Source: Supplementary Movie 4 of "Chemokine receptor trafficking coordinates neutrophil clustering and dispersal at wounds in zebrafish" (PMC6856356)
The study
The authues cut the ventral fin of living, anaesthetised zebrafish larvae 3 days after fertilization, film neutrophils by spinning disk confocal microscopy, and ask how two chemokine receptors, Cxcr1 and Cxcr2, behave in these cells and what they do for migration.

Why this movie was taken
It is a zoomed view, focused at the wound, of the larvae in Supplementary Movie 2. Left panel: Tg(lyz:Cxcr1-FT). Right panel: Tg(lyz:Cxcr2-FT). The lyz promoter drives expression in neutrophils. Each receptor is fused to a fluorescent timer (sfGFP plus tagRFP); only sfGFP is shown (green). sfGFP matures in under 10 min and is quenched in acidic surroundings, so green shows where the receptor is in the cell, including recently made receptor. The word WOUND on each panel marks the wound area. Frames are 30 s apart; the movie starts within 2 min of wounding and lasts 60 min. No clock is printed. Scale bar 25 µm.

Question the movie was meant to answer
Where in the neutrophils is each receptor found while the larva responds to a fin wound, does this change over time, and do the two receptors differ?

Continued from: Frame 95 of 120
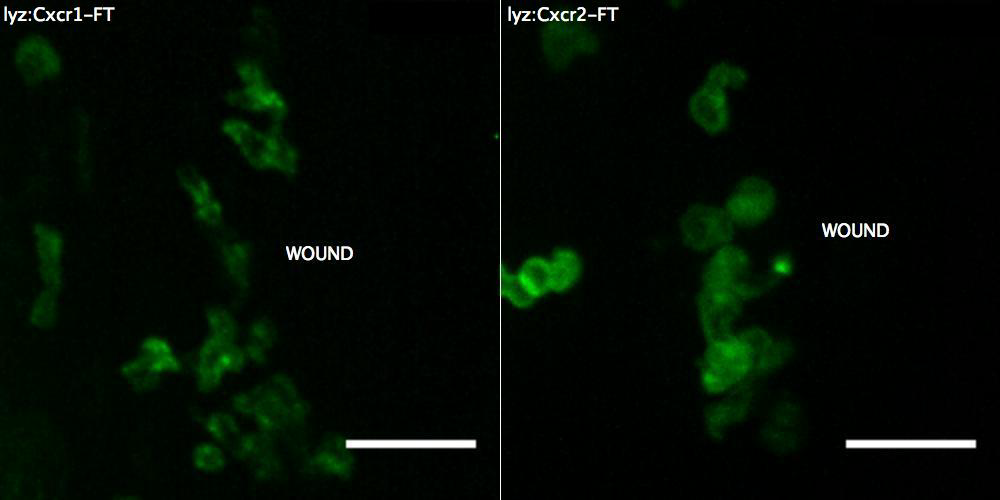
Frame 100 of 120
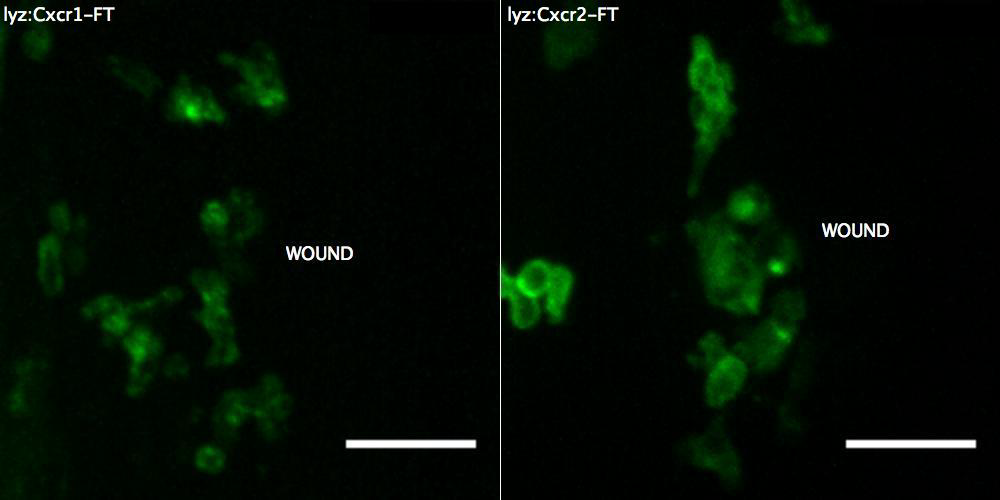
Neutrophils are still crawling into new pairings some 50 minutes after the cut, so their motility outlasts the early recruitment. One Cxcr1 cell travels about 25 µm in 2 minutes and meets the cell that earlier left the lower group, which had stretched and then compacted into a dotted ball; a thin dim process also joins them. An upper Cxcr1 cell moves roughly 15 µm away from the wound and gains a bright patch, from packed membrane or an internal pool.

The rod-shaped Cxcr1 cell behind the wound regains paired edges, so its ring loss was reversible, probably through shape or focus. The small round cell at the wound also keeps a Cxcr1 ring, so Cxcr1 is not uniformly cleared there.

Cxcr2 newcomers enter along the wound, their front advancing at least 10 µm in 30 seconds, and join the upper cell in a tapering chain whose curved rims remain visible. A lower-cluster cell is clearly rimmed, while the middle mass is mottled. The bright Cxcr2 spot barely moves as cells rearrange around it, supporting anchored membrane over a mobile endosome.

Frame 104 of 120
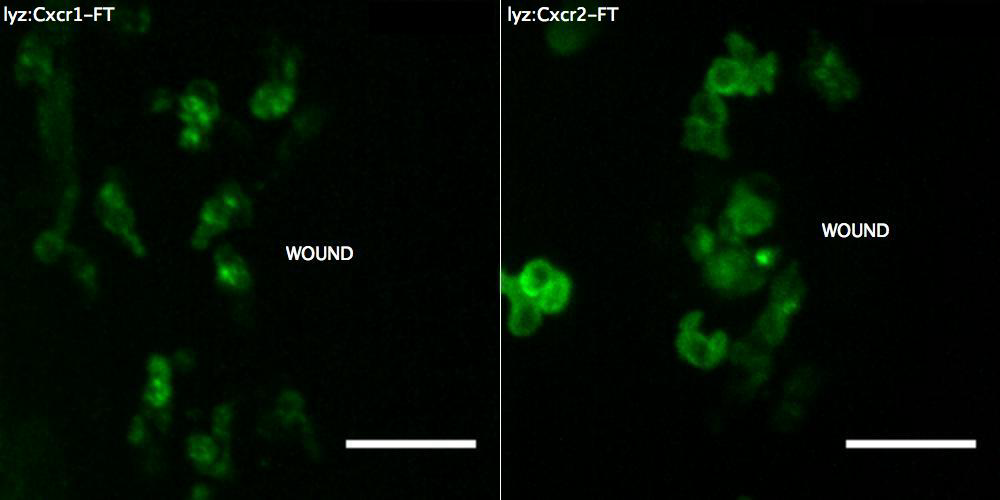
Neutrophils about 52 minutes after the cut still break contacts as readily as they make them. The two touching Cxcr1 cells separate and travel in opposite directions along the fin, ending about 34 µm apart after 2 minutes; one finishes with a narrow tail toward its former partner, probably a trailing uropod. Those nearest the wound merge into an arch, one member showing paired edges, then split again.

The bright patch in an upper Cxcr1 cell opens into a partial rim within 30 seconds and then looks dotted again. Packed membrane now explains that patch better than an internal pool, and some Cxcr1 probably remains at the surface.

The Cxcr2 chain reaches toward the middle cluster, then draws back and shortens into compact cells with visible rims. A neighbouring newcomer is patchy, however, and the middle cells still look filled. The bright Cxcr2 spot beside them shifts about 3 µm, so any anchor holding it is a loose one. The lower rimmed cell becomes cup-shaped with an uneven but clear outline, and the distant cells stay sharply ringed. Cxcr2 surface outlines thus remain the more consistent, despite overlap between receptors' patterns.

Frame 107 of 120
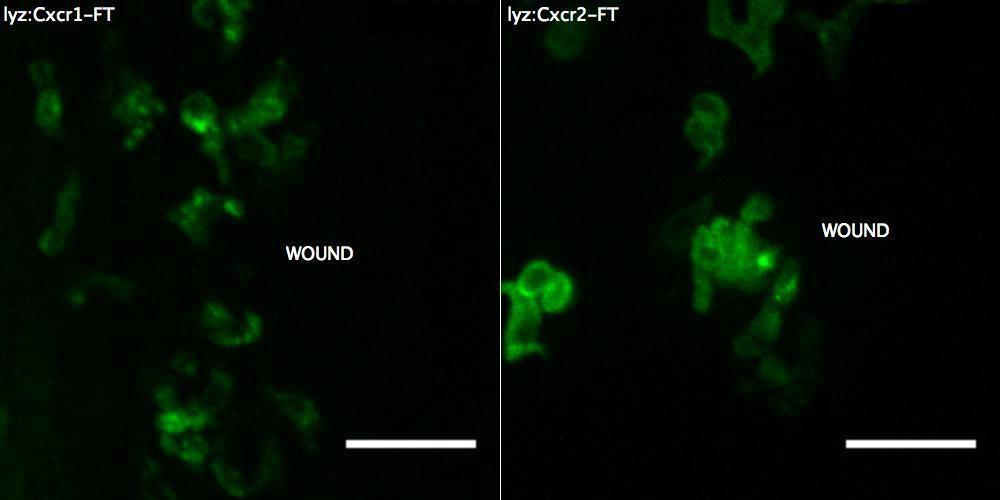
Neutrophils about 53 minutes after the cut can still rejoin a wound cluster quickly without losing surface Cxcr2. The cup-shaped cell stays curled for 30 seconds, then stretches into a long process with paired Cxcr2 edges and pulls its body roughly 18 µm into the middle cluster. There it shows a rim around a darker interior, with a narrow rear still trailing. The bright spot holds its place over these 1.5 minutes, fitting a loosely anchored tip. Upper Cxcr2 cells instead move away from the cluster, while the pair left between them keeps clear rims. The lower distant cell extends a broad foot, still rimmed.

The tailed Cxcr1 cell continues about 20 µm along the fin, supporting a trailing uropod, and ends dotted and ragged. Another dotted Cxcr1 cell regains a ring with a bright patch at the base of its tail, so its dots were at least partly a matter of shape or focus. Other Cxcr1 cells gather lower down as bright patches and broken edges, where overlap obscures receptor location.

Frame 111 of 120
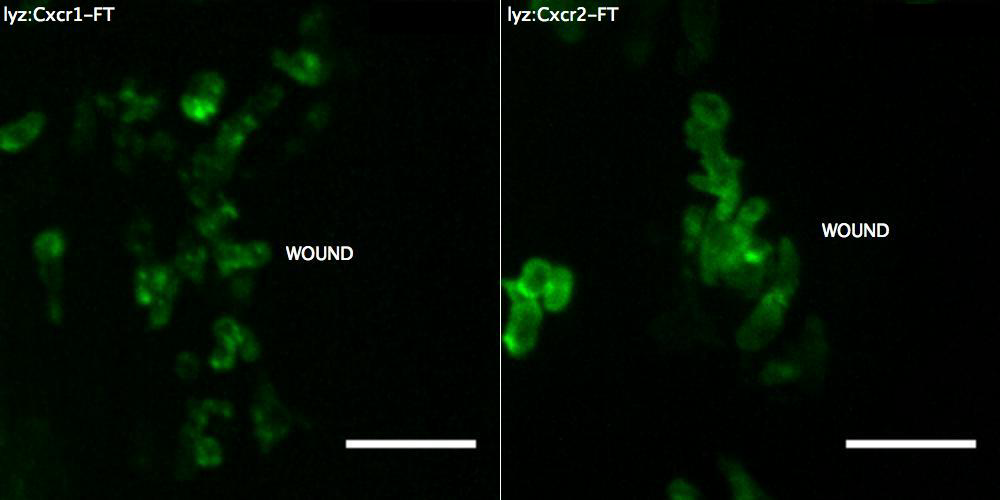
Neutrophils 55 minutes after the cut still bridge and leave groups within a minute, and Cxcr2 continues to outline many of them. From the middle Cxcr2 cluster, cells stretch along the wound, then send a lobed chain about 12 µm to the upper pair, joining it in the last 30 seconds. Curved outlines remain in the chain and a clear ring in the upper cell, though the cluster itself looks mottled. The lower distant cell draws in its foot, still rimmed, and new cells appear farther along the fin.

The ringed Cxcr1 cell resorbs its tail within about a minute and rounds up, and the bright patch at the former tail base becomes a cap lasting the rest of the interval. Membrane gathered from the tail is the likeliest source, though an internal pool is possible. Nearest the wound, Cxcr1 cells stretch out, then separate into dotted bodies with little continuous rim. A stretched cell behind them compacts yet keeps its bright dots, so elongation alone does not make them; vesicles remain plausible.

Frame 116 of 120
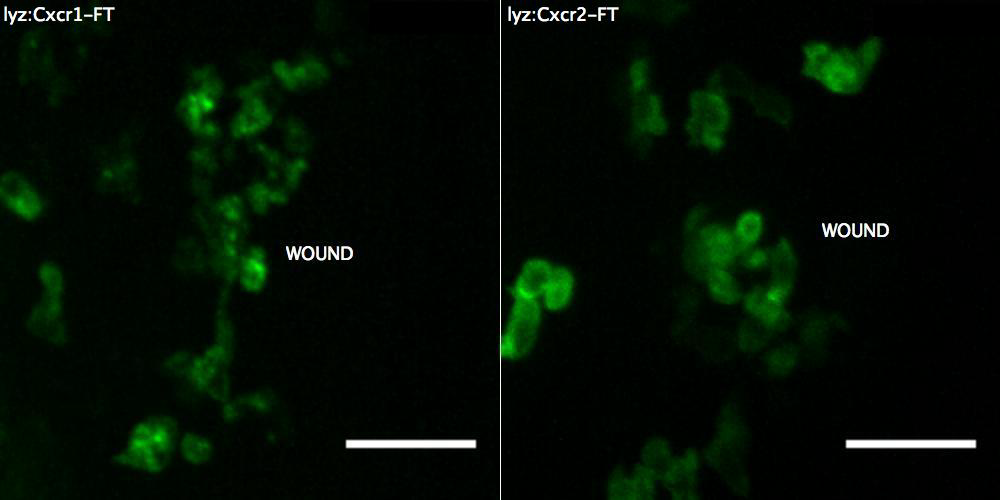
Neutrophils about 57 minutes after the cut still let go of one another by pulling in or stretching out thin connections. The Cxcr2 chain breaks from the middle cluster within 30 seconds and retracts away from it along the fin. Its cells then separate over the next 1.5 minutes into two ragged bodies with partial rims. The middle cluster looks mostly filled, but one cell regains a clear ring, so surface Cxcr2 is still present at the wound. The long-lived bright spot, which has crept only about 6 µm in some 10 minutes, dims abruptly where it stands, which could be membrane dispersing from a loosely anchored tip or a focus change. A newcomer crawls in along the wound, bright and patchy.

At the Cxcr1 wound, the group merges, then stretches along the margin. One cell draws away, leaving a thin, dotted strand about 19 µm long, probably a trailing tail. Another cell moves roughly 20 µm away from the wound and dims. The capped cell loosens into patches in the last 30 seconds, so its cap was temporary. Beside the wound, a compact cell shows a Cxcr1 rim around a darker interior, again arguing against complete clearance.

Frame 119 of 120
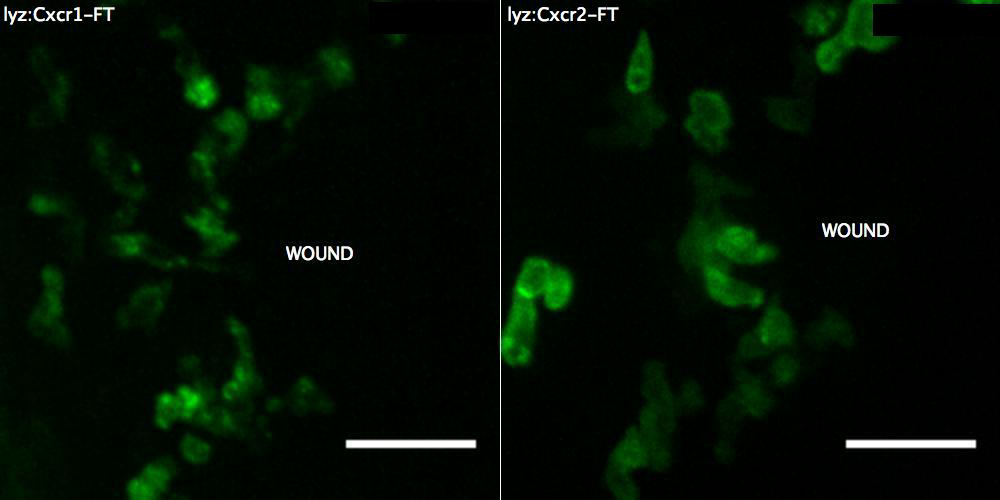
Neutrophils 59 minutes after the cut remain motile, and some are leaving the wound. From the Cxcr1 wound group, one cell draws away and moves about 12 µm in the last minute, its bright body ahead of a thin, beaded tail some 20 µm long that points back to the wound. The beads could be membrane bunches or vesicles. A lower Cxcr1 cell shows a bright ring, then becomes lobed within 30 seconds, so patchiness depends partly on shape or focus and some Cxcr1 probably remains at its surface.

The Cxcr2 newcomer moves back out along the fin, so its arrival was only a visit. The ringed cell of the middle cluster loses its ring as the cluster becomes two filled lobes tapering toward the wound, but an upper cell rounds into a clear ring and then a rimmed teardrop. The distant cells stay rimmed. Cxcr2 thus outlines wound cells more consistently to the end, while Cxcr1 is more often dotted; partial Cxcr1 internalisation is likely but not proven here.

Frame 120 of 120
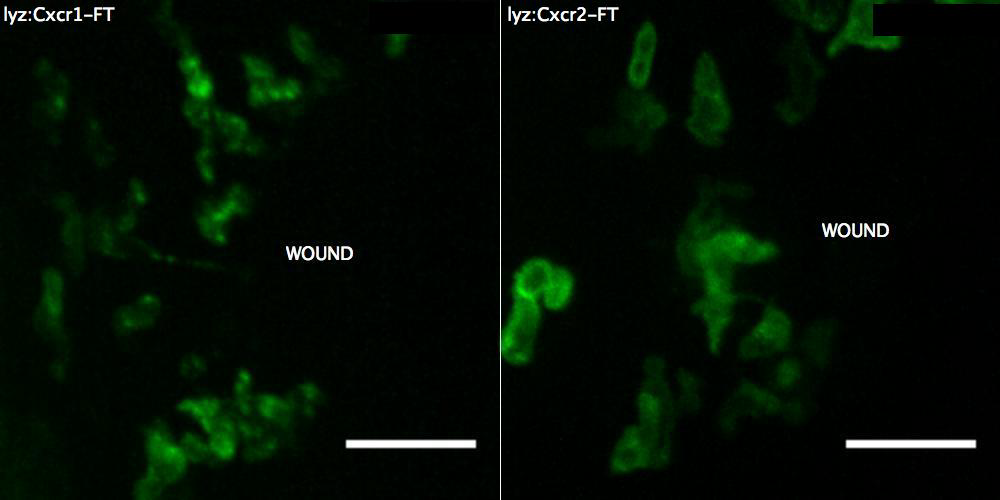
Neutrophils an hour after the cut are still remodelling within 30 seconds, so their response has not settled when filming ends. The Cxcr1 cell leaving the wound moves its body another 5 µm or so away and dims. Its beaded tail stays extended while the beads shift a few µm toward the body, fitting a membrane tether being drawn in, though vesicles could also travel along it. Another Cxcr1 cell pulls in its process by about 10 µm toward the lower group. Beside the wound, a partly rimmed Cxcr1 cell becomes two-spotted, so shape or focus probably contributes to the dotted pattern.

Two upper Cxcr2 cells elongate with outlines intact, and a lower cell shows a rim around a darker interior. The middle cluster looks filled and sends a lobe along the wound; the distant cells remain rimmed. Overall, Cxcr2 persists more clearly at the surface near the wound, while Cxcr1 is more often patchy, probably from partial internalisation, although these frames alone cannot prove it.

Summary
Damaged fin tissue is known to release attractants that neutrophils sense through Cxcr1 and Cxcr2; ligand can drive such receptors from the surface into endosomes, limiting responsiveness. At the start, both receptors outlined the cells to some degree. Within about 4 minutes of filming, neutrophils were crawling toward the wound, and the area they covered there grew about fourfold in the Cxcr1 larva and two-and-a-half-fold in the Cxcr2 larva over the hour. From about 16 minutes, Cxcr1 cells also left the wound or moved along its margin, while groups in both larvae formed, exchanged members and split within minutes. Individual cells often covered 20 µm in 2–5 minutes, stretching and trailing narrow rears.

Cxcr1 was patchier than Cxcr2 in fin cells from the first minutes, and its small bright spots roughly doubled per cell area by about 30 minutes and stayed high, although some rings persisted or returned. Cxcr2 kept rims in many wound cells, sometimes around bright internal material, while other clustered cells looked filled. Distant Cxcr2 cells stayed sharply rimmed. Motility and grouping had not settled at 59.5 minutes.

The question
The movie answers largely. Both receptors begin with visible rims (frame 1). Near the wound, Cxcr1 becomes more dotted (frames 64, 81, 104, 120): about 1.5 spots per 100 µm² at first, 3–4 after 30 minutes. Cxcr2 stays mostly near 0.5 throughout and more consistently outlines cells (frames 81, 104, 120), alongside mottled or filled ones. The receptors therefore differ, with Cxcr2 better retained at the surface; cell edges are similarly sharp in both larvae, so focus alone does not explain it. In the study's companion movie, Cxcr1 wound cells with cxcl8a knocked down show few spots (about 1.1 per 100 µm²), while those with cxcl8b knocked down stay spotted (about 4), which supports ligand-driven internalisation, probably through Cxcl8a. In human neutrophils CXCL8 internalises both receptors and CXCR1 seems to recycle faster than CXCR2 (PMC6321254), so the pattern here need not carry over. Limits remain: Cxcr1 rings reappear (frames 74, 100, 107), shape and overlap can mimic dots, and there is one larva per receptor or knockdown, filmed at different times after wounding for the knockdowns. There is no membrane or endosome marker, and lysosomal receptor is invisible. The captions for this footage also disagree on its start, within 2 or within 10 minutes of wounding.

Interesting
1. Several bright Cxcr2 neutrophils away from the wound reshape and touch, from frame 88 as a row of at least three, but travel little and keep sharp rims (frames 1–120). They may receive too little attractant, or be confined or retained by local tissue. The behaviour is clear; the cause is a guess. A ligand source placed beside them, with tissue boundaries labelled, would separate these.

2. Neutrophil groups form and dissolve within minutes, with cells moving both ways (frames 40, 77–81, 104). Short-lived signals between neighbours could draw cells together; in zebrafish wounds, clustering neutrophils make LTB4, and clusters at ventral fin cuts are less compact than at laser wounds (PMC7372224). I am confident of the turnover, not of signalling here. Tracking with a calcium or LTB4 reporter, and blocking LTB4 receptors, would test it.

3. Neutrophils leave bright receptor at thin tips and tails. One Cxcr1 tip stays in place on a thread while its cell moves (frames 47–60), a Cxcr2 spot creeps only about 6 µm in some 10 minutes (frames 95–114), and a Cxcr1 cell leaving the wound trails a beaded tail whose beads shift toward the body (frames 119–120). These may be anchored membrane tethers or vesicle-carrying processes, and could leave membrane behind. Confidence is moderate for tethers, low for their content. Membrane and Rab5 markers with faster imaging would distinguish them.

